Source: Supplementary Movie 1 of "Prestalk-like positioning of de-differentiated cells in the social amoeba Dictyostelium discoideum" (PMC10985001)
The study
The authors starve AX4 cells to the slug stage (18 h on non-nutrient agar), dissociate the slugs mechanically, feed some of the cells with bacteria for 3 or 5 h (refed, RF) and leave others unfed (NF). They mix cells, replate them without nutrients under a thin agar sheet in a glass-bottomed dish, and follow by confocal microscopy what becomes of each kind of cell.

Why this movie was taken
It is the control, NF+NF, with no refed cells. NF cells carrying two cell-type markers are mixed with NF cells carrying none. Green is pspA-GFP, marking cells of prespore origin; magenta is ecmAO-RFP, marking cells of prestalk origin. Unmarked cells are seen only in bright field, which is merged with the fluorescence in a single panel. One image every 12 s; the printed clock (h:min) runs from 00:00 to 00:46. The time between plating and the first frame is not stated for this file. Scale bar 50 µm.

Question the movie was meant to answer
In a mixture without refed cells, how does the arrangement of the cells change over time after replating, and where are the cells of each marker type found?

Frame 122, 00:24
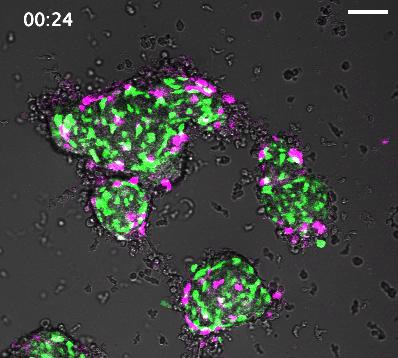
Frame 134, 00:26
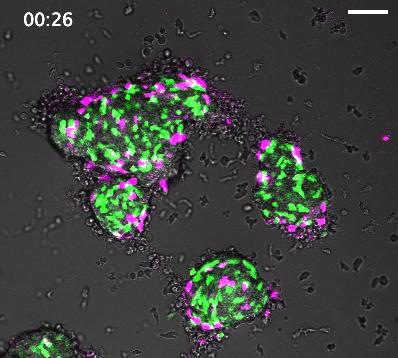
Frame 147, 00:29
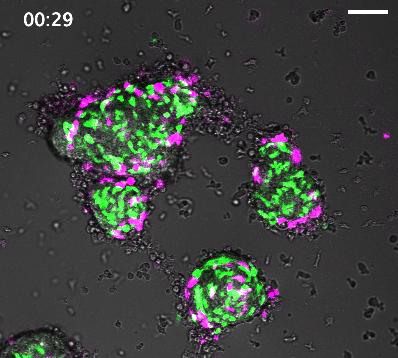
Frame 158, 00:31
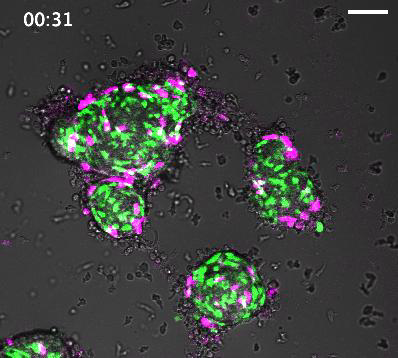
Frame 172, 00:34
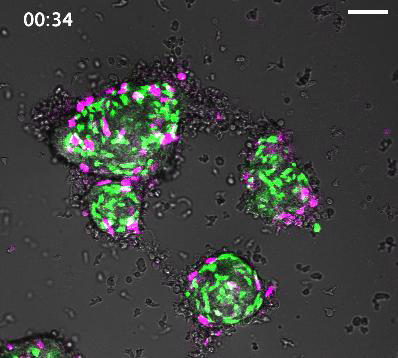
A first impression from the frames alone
Rotation starts in the interior and spreads outward to the rim over about ten minutes. Seen and recorded in the notes: the interior turns clockwise at 2–3 µm/min by about 00:24 while the flank hardly moves. The outer ring follows partly by 00:31 and fully by 00:34, and the whole section turns at 7–8 µm/min by 00:38. Cells crawling on an outside surface would be expected to drive the rim first, so an interior start argues for a drive inside the tissue, with friction at the border delaying the rim. Rotating cAMP waves are known in mounds, but none is visible here. A change of focal plane near 00:22 makes the exact onset uncertain.

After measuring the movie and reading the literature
Inside of a spinning cell clump outruns its rim
In one clump of re-gathering slime-mould cells, a slow turning seen at all depths speeds up in the middle zone first while most of the rim, above all its left side, lags for about nine minutes before gaining speed.

The tests that would decide the cause, 3D tracking and a signal reporter, cannot be run on this movie. What follows is one event in one mass.

When dissociated slug cells gather again, the lowest mass of this control movie rounds up and spins clockwise. The first reader proposed that the spin begins inside and spreads to the rim, pointing to a motor within the tissue.

A lag of the rim is real. With a method that recovered imposed rotations correctly, tissue about 28 µm from the centre turns at 4-7 µm/min during frames 117-164 while the ring at 43 µm turns at 1.3-2.4; after frame 165 the values are about 9 and 6. Split by direction, the rim is slower than the mid zone in 27 of 29 sector-windows in that period, and in 23 of 27 to 26 of 30 when the assumed centre is moved by 5 µm; before it the count is 10 of 15 and after it 12 of 21.

A start in the interior is not confirmed. From frame 80 to 117 the whole section already turns slowly, at about 2 µm/min from rim to core, and the left rim is among the fastest parts as a tail is drawn in. In angular terms the inside does lead from the first window, so the mass was never rigid. The speeding-up appears first at mid radius. The left rim then nearly stops and later moves again, starting around frames 160-165; the lower left follows more slowly, and the top never stalls.

Focus was checked. A step at frame 108 affects all masses; one at 164 is clear only in this mass. The lag persists between them, so they are unlikely to create it, but they limit how exactly its beginning and end can be timed.

Seen: the order of speeds. Untested: why. Drag or attachment at the border is the likeliest reason for the lag, but the right rim lags too, away from the tail, so one tether is not enough. In this plane the still left rim is unlikely to be pulling the faster tissue beside it, which favours part of the reader's argument; layers above or below could still drive the turn.

No repeat was found: Movie 2 showed no full rotation, Movie 3 is too coarse, and three neighbouring masses gave none, one of them leaning the other way. The source figures opened show sorting, not rotation. Mound rotation is well known; PMC9623536 measured it at similar or higher speed, rising outward. Only the temporary rim lag was not found in print, a modest addition.

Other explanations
1. Motor inside the tissue, motion passed outward by cell-cell traction or a rotating signal (the reader's), about 0.2. For: mid zone outruns rim in 27 of 29 sector-windows; angular speed higher inside throughout. In this plane the near-still left rim is unlikely to be pulling the faster tissue next to it. Against: rim and interior have similar linear speed at first; left rim leads at 109-117; top rim moves at 4-8 µm/min. No reporter, so a cAMP wave is neither seen nor excluded. This is compatible with border drag, which explains the lag without locating the motor.
2. Cells above or below the section drive it by crawling on glass or agar, about 0.1. Untestable here.
3. Change of optical section makes the apparent delay, about 0.15. For: step at 108 just before the lag and a local one at 164 near its end. Against: windows avoid both; lag persists through the 45 frames between; left rim seems to move by 160.
4. Drift or translation of the mass: unlikely to give it; mass-centred frame, and the count holds under 5 µm centre shifts.

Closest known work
Nearest: PMC9623536 (opened). Same: Dictyostelium mound cells rotate together (for about 4-6 h); peripheral tangential speed 11-15 µm/min; speed rises with distance from the centre; a contact-following model begins incoherent and rotates after 30 min. Different: ordinary mounds, and no lagging rim in the passages read. Left as new: only the temporary rim lag during speeding-up, in one mass rebuilt from slug cells.
PMC6345914 (opened): rotational cAMP wave propagation in loose mounds; cites Rappel 1999 on vortex states, which I did not open.
PMC6478855 (opened): spiral cAMP waves, rotational movement in slugs.
PMC3861886 (opened): review; late aggregates with rotating cells ascribed to scroll waves.
PMC7213982 (opened): contact following without chemotaxis; a possible non-cAMP drive.
PMC9943890 (opened): epithelial colony rotation; cites speculation that border cells start it and pass it inward, the opposite order.

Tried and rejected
Against or weakening: equal linear speed of rim and interior before frame 117; left rim leading at 109-117; top rim faster than mid zone at 128-140 (7.7 vs 3.2); lower-left rim slow after 165; rim still slower in 12 of 21 sector-windows after the supposed catch-up; left-rim rise at 171-178 falls to 3.8 or 1.9 with two of four shifted centres.
My first version said only certain sectors lagged; the count shows a wider lag, so that is withdrawn.
Other masses: the right lower lobe turns the other way, inner faster at 70-89 (2.9 vs 0.9, correlation 0.64), outer faster at 90-109 (3.9 vs 0.7) and later; centre placed by eye, so ambiguous but on balance against an inside-first rule. Small-left and upper-left masses: mostly under 1-2 µm/min, no consistent order.
Debris drift correction gave conflicting values and was dropped. A failed mass mask was replaced.

